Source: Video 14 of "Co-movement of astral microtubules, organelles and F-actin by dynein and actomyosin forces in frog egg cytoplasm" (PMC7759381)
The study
The authors ask how microtubule asters, organelles, actin and cytosol move relative to one another in very large egg cells between mitosis and cytokinesis. Most of the work uses frog egg extract.

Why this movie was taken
It is a preliminary check in a living egg. A zebrafish embryo is filmed after first mitosis; no drug or mutation is mentioned. Microtubules are labelled with EMTB-3GFP, the microtubule-binding domain of Ensconsin fused to three GFPs (greyscale, bright). The paper identifies the large dark objects as lipid droplets, which are not separately labelled. Green arrows, titled "Flow of MTs", are local flows of the microtubule channel estimated by particle image velocimetry; no arrow scale is given. Single panel. The printed clock runs from 11.5 to 24.5 min; its zero is not defined. Scale bar 50 µm.

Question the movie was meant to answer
How do the microtubule asters and the droplets behave over time after first mitosis, and how do their movements compare?

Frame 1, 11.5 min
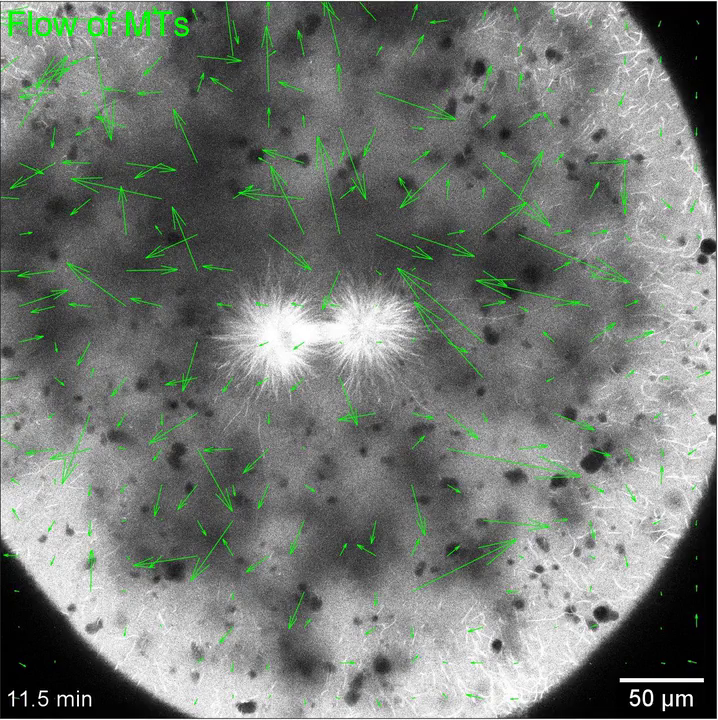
This is a one-cell zebrafish embryo, a cell hundreds of micrometres wide that must carry its centrosomes and sister chromosomes far apart before cleaving. In large fish and frog eggs, falling Cdk1 activity at mitotic exit lets each centrosome's aster grow toward the cortex, microtubule plus ends leading. Dynein, anchored on organelles or elsewhere in the cytoplasm, is thought to pull on these microtubules and move the asters apart. What is unsettled is whether an aster slides through cytoplasm that stays behind or carries its contents along. EMTB-3GFP reports the microtubules, and the unlabelled lipid droplets serve as passive markers of what surrounds them.

The cell appears to be just leaving mitosis. Two compact asters, with centres about 55 µm apart and rays about 30 µm long, are joined by a dense microtubule bridge, probably the remaining spindle midzone. Their rays end far short of the cortex, where a separate population of short, curved microtubules lies. Most droplets sit in cytoplasm the asters have not yet reached. The flow arrows there are long but point in conflicting directions, so they probably reflect poor tracking where few microtubules are resolved rather than real streaming; arrows over the asters are short.

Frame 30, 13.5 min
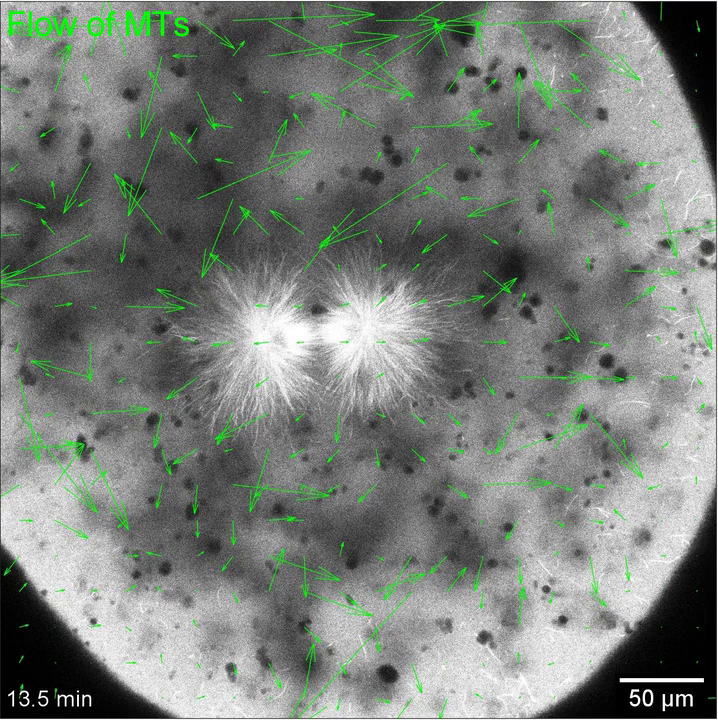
The cell is now well into anaphase or telophase, and its asters are growing and separating together. Their centres have moved from about 55 to about 67 µm apart, while the longest rays have lengthened from about 35 to 50 µm. Plus ends are therefore advancing faster than the centres, as expected when falling Cdk1 activity permits net polymerisation. The midzone bridge is thinning in the middle, leaving two dense patches on the asters' facing sides.

Arrows along the spindle axis now diverge, each half pointing outward. That fits transport of the asters, though ray growth could add to the measured flow. Few droplets lie within the asters and those outside cannot be followed reliably, so entrainment remains undecided.

Meanwhile, the short cortical microtubules have thinned out to well under half their earlier abundance. The periphery may be a step behind the centre, with mitotic conditions there still destabilising microtubules. The cell's outline also widened by about 5-10 µm over these two minutes, so a change in cell shape or focal depth could contribute.

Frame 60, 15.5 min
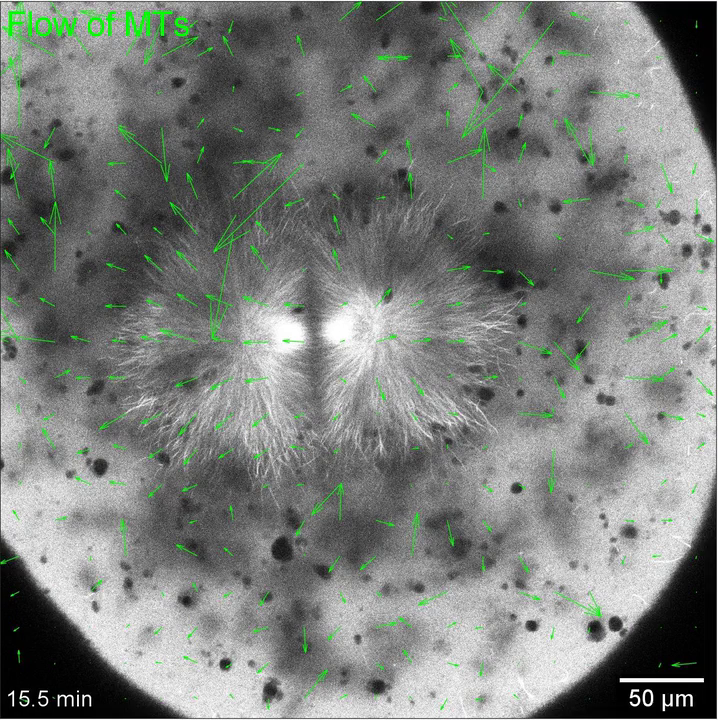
The asters are now expanding much faster than their centres separate. They span about 240 µm along the spindle axis, up from about 170 µm, so each outer edge advanced roughly 17 µm/min. They also broadened at a similar rate across the axis, whereas their increasingly diffuse centres, judged from where the rays converge, gained roughly 15 µm to reach about 80 µm apart. Peripheral rays remain dense despite their spread; in frog egg extracts, nucleation away from centrosomes can sustain such growth (PMC5207775), and it probably contributes here.

The midzone bridge was nearly gone by 14.5 min and not visible by 15.5 min, leaving a microtubule-poor seam between the asters. The dense patches flanking it, probably half-spindle remnants or microtubules around chromatin, moved from about 19 to 31 µm apart.

Flow over both asters is now coherent and outward. One droplet beside the former bridge moved about 11 µm with its neighbouring aster, the first hint of co-movement. A single droplet cannot distinguish bulk entrainment from transport along microtubules.

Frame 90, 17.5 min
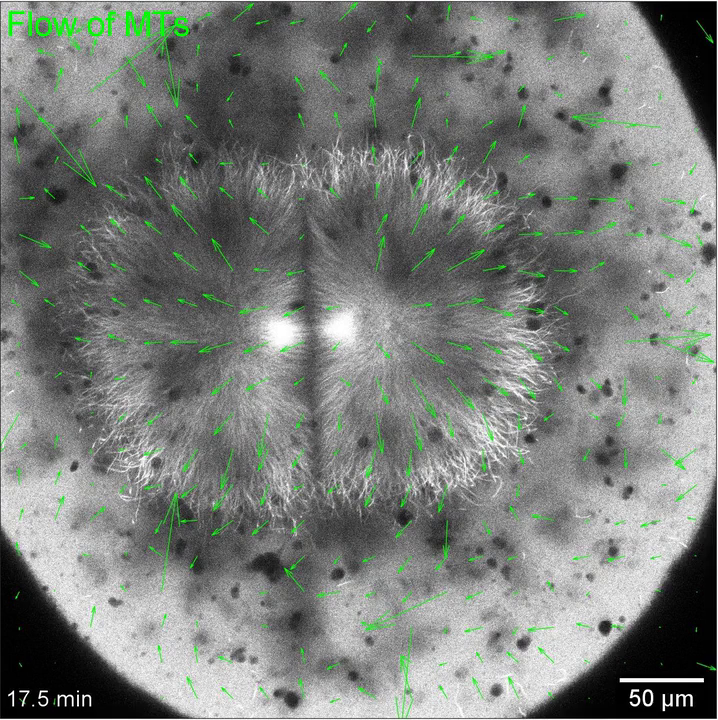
The asters are still growing outward, but unevenly. Along the spindle axis each outer edge advanced about 10 µm/min, down from 17, while across the axis each advanced about 15 µm/min. The cortex lies well beyond the rim, so contact does not explain the slowing; limiting subunits or local cytoplasmic differences might.

Where the asters meet, growth has lengthened the microtubule-poor seam to nearly their full height. Local inhibition where antiparallel microtubules overlap is thought to hold such boundaries in large embryos (PMC12979205), and a similar block is probable here. The aster centres are still moving apart, from about 80 to about 100 µm, but the dense patches flanking the seam separated by only about 3 µm. The patches are therefore being left behind near the seam and are not the aster centres, which fits midzone or spindle remnants.

Microtubule flow is radial and tends to be faster away from the centres, as in a stretching network, though rim growth may contribute. Two droplets engulfed by one aster crept outward about 5 µm in 1.5 min while its edge swept past. Thus plus-end growth outruns droplet movement, although the droplets may still move with the surrounding microtubules.

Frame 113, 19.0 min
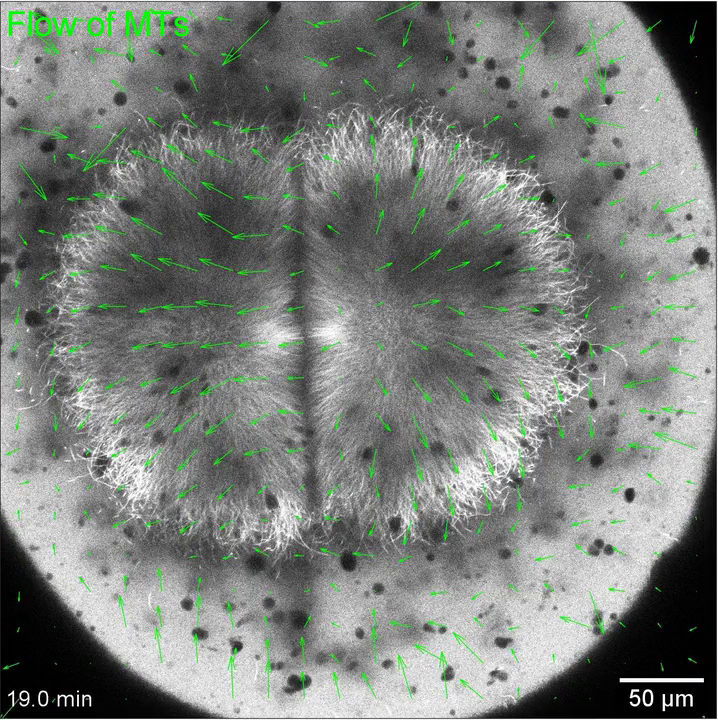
The asters keep growing by plus-end advance, now almost evenly: each outer edge gained roughly 15 µm/min both along and across the spindle axis, and the centres moved apart from about 101 to 117 µm. The axial slowing I noted earlier was therefore transient, which weakens subunit depletion as its cause.

Inside, the contents are moving too. Two droplets well inside one aster moved steadily outward about 7-8 µm in 1.5 min, in line with local microtubule flow but at about a third of the rim's speed. This strengthens the case for co-movement of network and droplets. Two droplets at the rim slid 4-7 µm, mostly sideways, as it overtook them, so here the advancing edge did not drive droplets ahead of it.

The cell surface is contracting meanwhile. The visible outline moved inward about 5-11 µm over much of the lower periphery, and its lower right stretch became notched and angular. Droplets beyond the rim there drifted inward, fastest (about 5-6 µm/min) near the cell edge and slowest beside the aster. The push therefore comes from the periphery. Actomyosin contraction of the cortex is a likely cause: in other eggs a surface contraction wave accompanies mitotic exit (PMC5636809), but actin is unlabelled here.

The dense patches beside the seam faded without separating further, probably as spindle remnants disassembled. A thin microtubule link between them was visible around 18-18.5 min, perhaps residual midzone.

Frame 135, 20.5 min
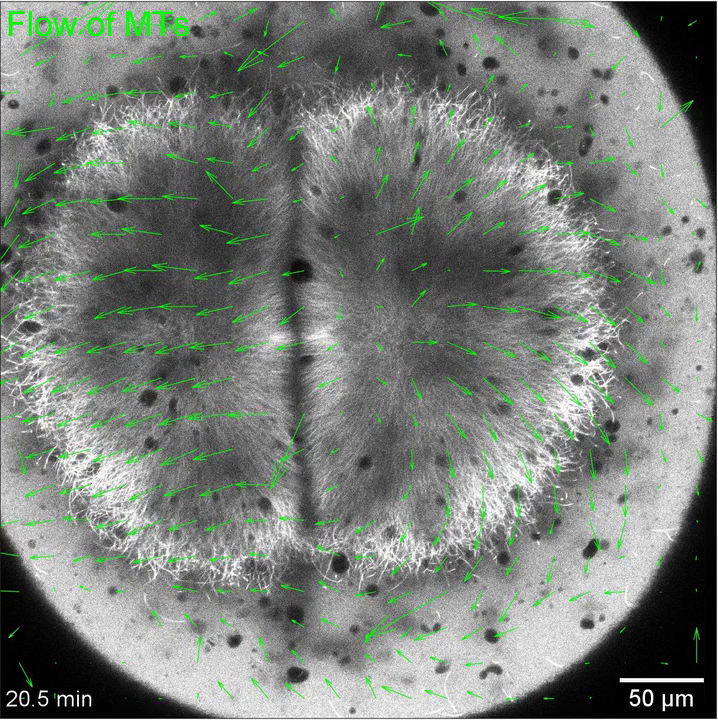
The asters are still growing, and their contents now move in a graded way. The left aster's outer edge gained about 16 µm/min and most other edges about 11, while the aster centres separated from about 117 to 133 µm. Droplets inside moved outward more slowly, about 3-6 µm/min, in directions broadly matching local microtubule flow. In the right aster, a droplet near the seam barely moved, whereas those farther out moved about 5-9 µm in 1.5 min. This strengthens the case for a network that stretches and carries organelles, pulled by dynein, bulk actomyosin or both, though direct droplet transport along microtubules remains possible.

In the left aster, flow now points more uniformly away from the seam. The seam itself drifted about 4 µm toward that side, so translation of the whole aster pair adds to the spreading.

Droplets reached by the rim shifted only a few micrometres before being engulfed. Beyond it, several still drifted inward, again fastest toward the cell surface. The surface contraction is now ending: after about 20 min the outline began to move back out, and its notched lower right stretch was becoming smooth.

The microtubule-poor seam persists, crossed by a thin link between fading patches, probably residual midzone. A large droplet appeared in the seam, most likely by rising or sinking into focus.

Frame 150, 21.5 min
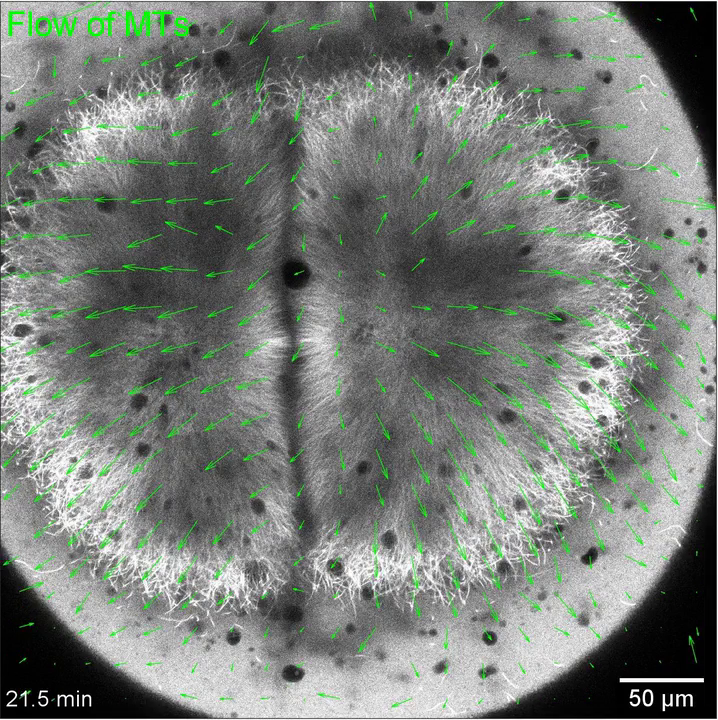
The asters keep growing toward the cortex while their interior follows more slowly. The right aster's outer edge and lower margin each advanced about 14 µm in a minute, and its upper margin about 7. Droplets inside both asters mostly moved outward 4-8 µm, faster toward the right aster's periphery than near the seam, and broadly along local microtubule flow. This again fits a stretching network that carries organelles.

Just ahead of the lower right rim, droplets moved outward about 3-5 µm, where I had mostly seen inward or sideways drift. The movement weakened with distance, and droplets more than about 60 µm beyond the rim still hardly moved or drifted inward. That pattern points to the moving network dragging or displacing nearby cytoplasm, so my statement that the edge did not drive droplets ahead needs qualifying. The cell outline also moved out by up to about 5 µm as its contraction relaxed, which may help.

The left aster's flow now fans out below its centre, yet the seam drifted another 3 µm toward the left aster, so translation of the pair continues beneath the spreading. The seam persists, but microtubules cross its upper end, perhaps because overlaps in this younger region are not yet pruned.

Near the right aster's centre, a faint cluster of small microtubule-free bodies has come into view.

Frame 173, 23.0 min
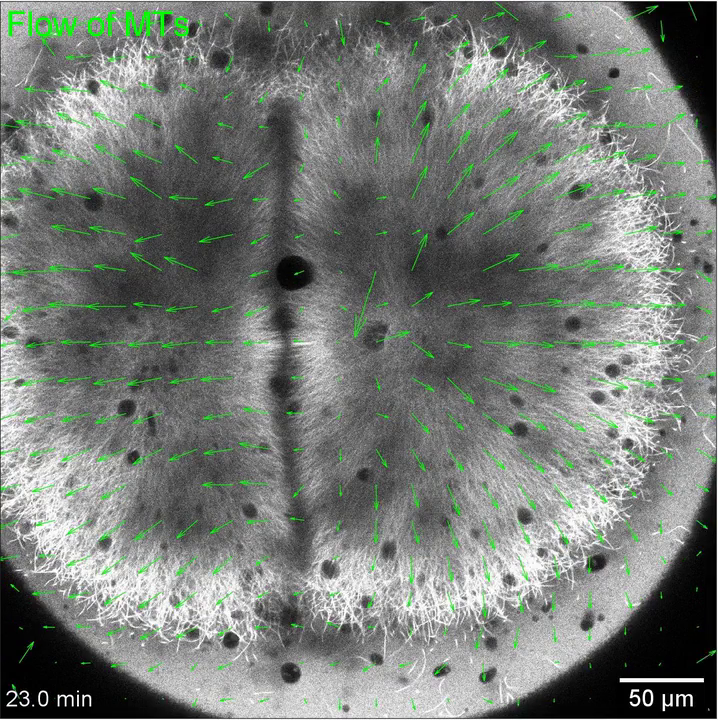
The asters are closing on the cortex while carrying their contents at roughly a third of the speed of the plus-end front. The right aster's outer, lower and upper edges each advanced about 13-16 µm/min, leaving roughly 20 µm to the cell edge; the left aster's lower flank is nearly there. The aster centres separated from about 139 to 152 µm.

Droplets well inside both asters moved outward 7-11 µm, steadily and along local microtubule flow, while those near the seam moved about 4-6 µm. Along the spindle axis their speed rises almost linearly with distance from the seam, by about 3% per minute, and only about 1% per minute across it. Neighbours thus keep their arrangement while slowly spreading apart, which favours a shared network stretching mainly along the axis over independent transport.

Ahead of the upper and lower right rim, droplets again moved outward about 6 µm, less with distance from the rim, while the cell edge hardly moved. This supports drag on adjacent cytoplasm. The large droplet in the seam stayed put, as expected where opposing movements balance, and other droplets are coming dimly into view there.

Near the right aster's centre, the cluster of small microtubule-free bodies became a clearer, roughly 15 µm structure and moved about 7 µm away from the seam. It may be karyomeres, the chromosome-bearing vesicles that fuse into early zebrafish nuclei, but chromatin is unlabelled.

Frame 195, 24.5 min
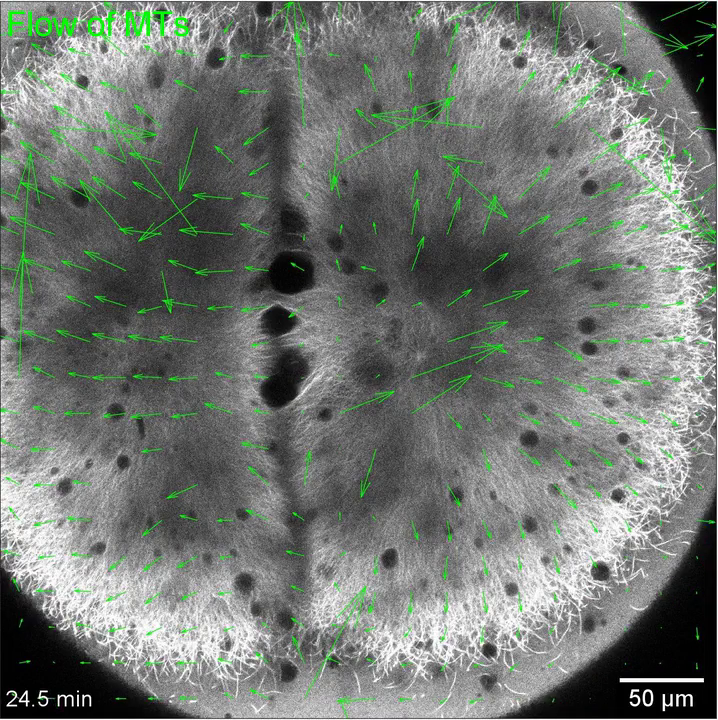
The asters are finishing their growth to the cortex while their contents trail behind. Plus ends now reach the cell edge along the left aster's lower flank and lie within about 10-15 µm of it around much of the right aster; rim growth stays near 14 µm/min.

Droplets inside both asters moved outward about 5-8 µm, somewhat less than before, still broadly along the coherent flow. A droplet just inside the lower right cortex moved only 1-2 µm as microtubules approached. Outward cytoplasmic movement must stop at the cell boundary, which may now be slowing the stretching network.

By 24.0 min the putative karyomere cluster had moved another 7 µm away from the seam, and the aster centres had reached about 158 µm apart, so the two sets of central contents are still separating.

At 24.5 min two seam droplets that had been dim became large and sharp, the midzone link vanished and the cluster blurred. These changes came together with wildly crossing arrows: most likely a focal jump, not droplet recruitment or link severing. In this plane a small radial focus, probably a centrosome, is visible beyond the cluster on the side away from the seam. Furrowing cannot be judged, because the cell edges at both ends of the seam lie outside the field.

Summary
A zebrafish egg must spread its division asters across a huge cytoplasm after mitosis. At 11.5 min, two compact asters flanked a dense midzone, their centres about 55 µm apart. They separated and grew, probably as Cdk1 activity fell. By 15.5 min they spanned about 240 µm, with a microtubule-poor seam between them. This is probably a zone where antiparallel overlaps are inhibited, as proposed for other large asters (PMC12979205).

From 15.5 to 24.5 min, plus ends advanced mostly at 10-17 µm/min and kept the rim dense, probably with help from nucleation away from centrosomes. The aster centres kept separating at about 9 µm/min, from about 80 to about 158 µm by 24.0 min. Engulfed droplets moved outward at usually 3-7 µm/min, slowest beside the seam and faster farther out. The asters thus behaved like a stretching, organelle-carrying network whose edge grew faster than its contents moved. The force is not tested here. Dynein is one candidate; in frog extract, myosin-II contraction of an actin gel drives similar separation and flows (PMC13640693, a preprint). Around 18-20 min the cell surface contracted and then relaxed. By 24.5 min, microtubules reached the cortex along the left aster's lower flank and nearly reached it around the right. Furrowing cannot be judged, because the cell edges at both ends of the seam are outside the field.

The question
The movie answers partly. Asters expand and separate, and droplets inside them move outward broadly along local microtubule flow. The 20.5-24.0 min frames show this best: along the spindle axis, droplet speed rises almost linearly with distance from the seam, by about 3% per minute. Between 21.5 and 24.5 min, two neighbouring droplets in the left aster moved about 12-14 µm outward, of which about 5 µm was drift of the whole aster pair. They kept their arrangement while slowly spreading apart, favouring a shared stretching network over independent transport. Rim microtubules advanced about three times faster than droplets and mostly engulfed them, so an advancing front is not itself bulk movement.

The comparison with microtubule flow remains qualitative: arrows lack a scale, may include rim growth, and are unreliable at 11.5 min and in parts of 24.0-24.5 min. Co-movement does not identify the force, and cytosol was not tracked.

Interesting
1. Short cortical microtubules, abundant at 11.5 min, were sparse by 13.5 min, long before the asters arrived. The periphery may enter or leave mitosis later than the centre. Confidence is moderate: the cell outline widened as they were lost, so shape or focus could contribute, but few returned near the right-hand cell edge when the outline shrank again around 19 min. Test: film several depths with a Cdk1 activity sensor.

2. Two forces seem to move cytoplasm beyond the rim. Around 17.5-19.0 min it drifted inward, fastest beside the contracting, notched cell surface. By 21.5-23.0 min it moved outward, fastest beside the aster and fading over roughly 85 µm. A cortical contraction at mitotic exit, as in other eggs (PMC5636809), may give way to drag from the approaching network. Confidence is high in the pattern and moderate in its cause. Test: track injected beads and cortical actin in three dimensions, with and without myosin or dynein inhibition.

3. The contents stretch mainly along the spindle axis (about 3% per minute, against about 1% across it), although the rim grows at similar speed in both directions. Separation of the asters, more than radial spreading, may therefore set the internal flow. Confidence is moderate, because few droplets were tracked in the upper half. Test: repeat the droplet tracking in an egg with a single aster, where stretch should be equal in all directions.

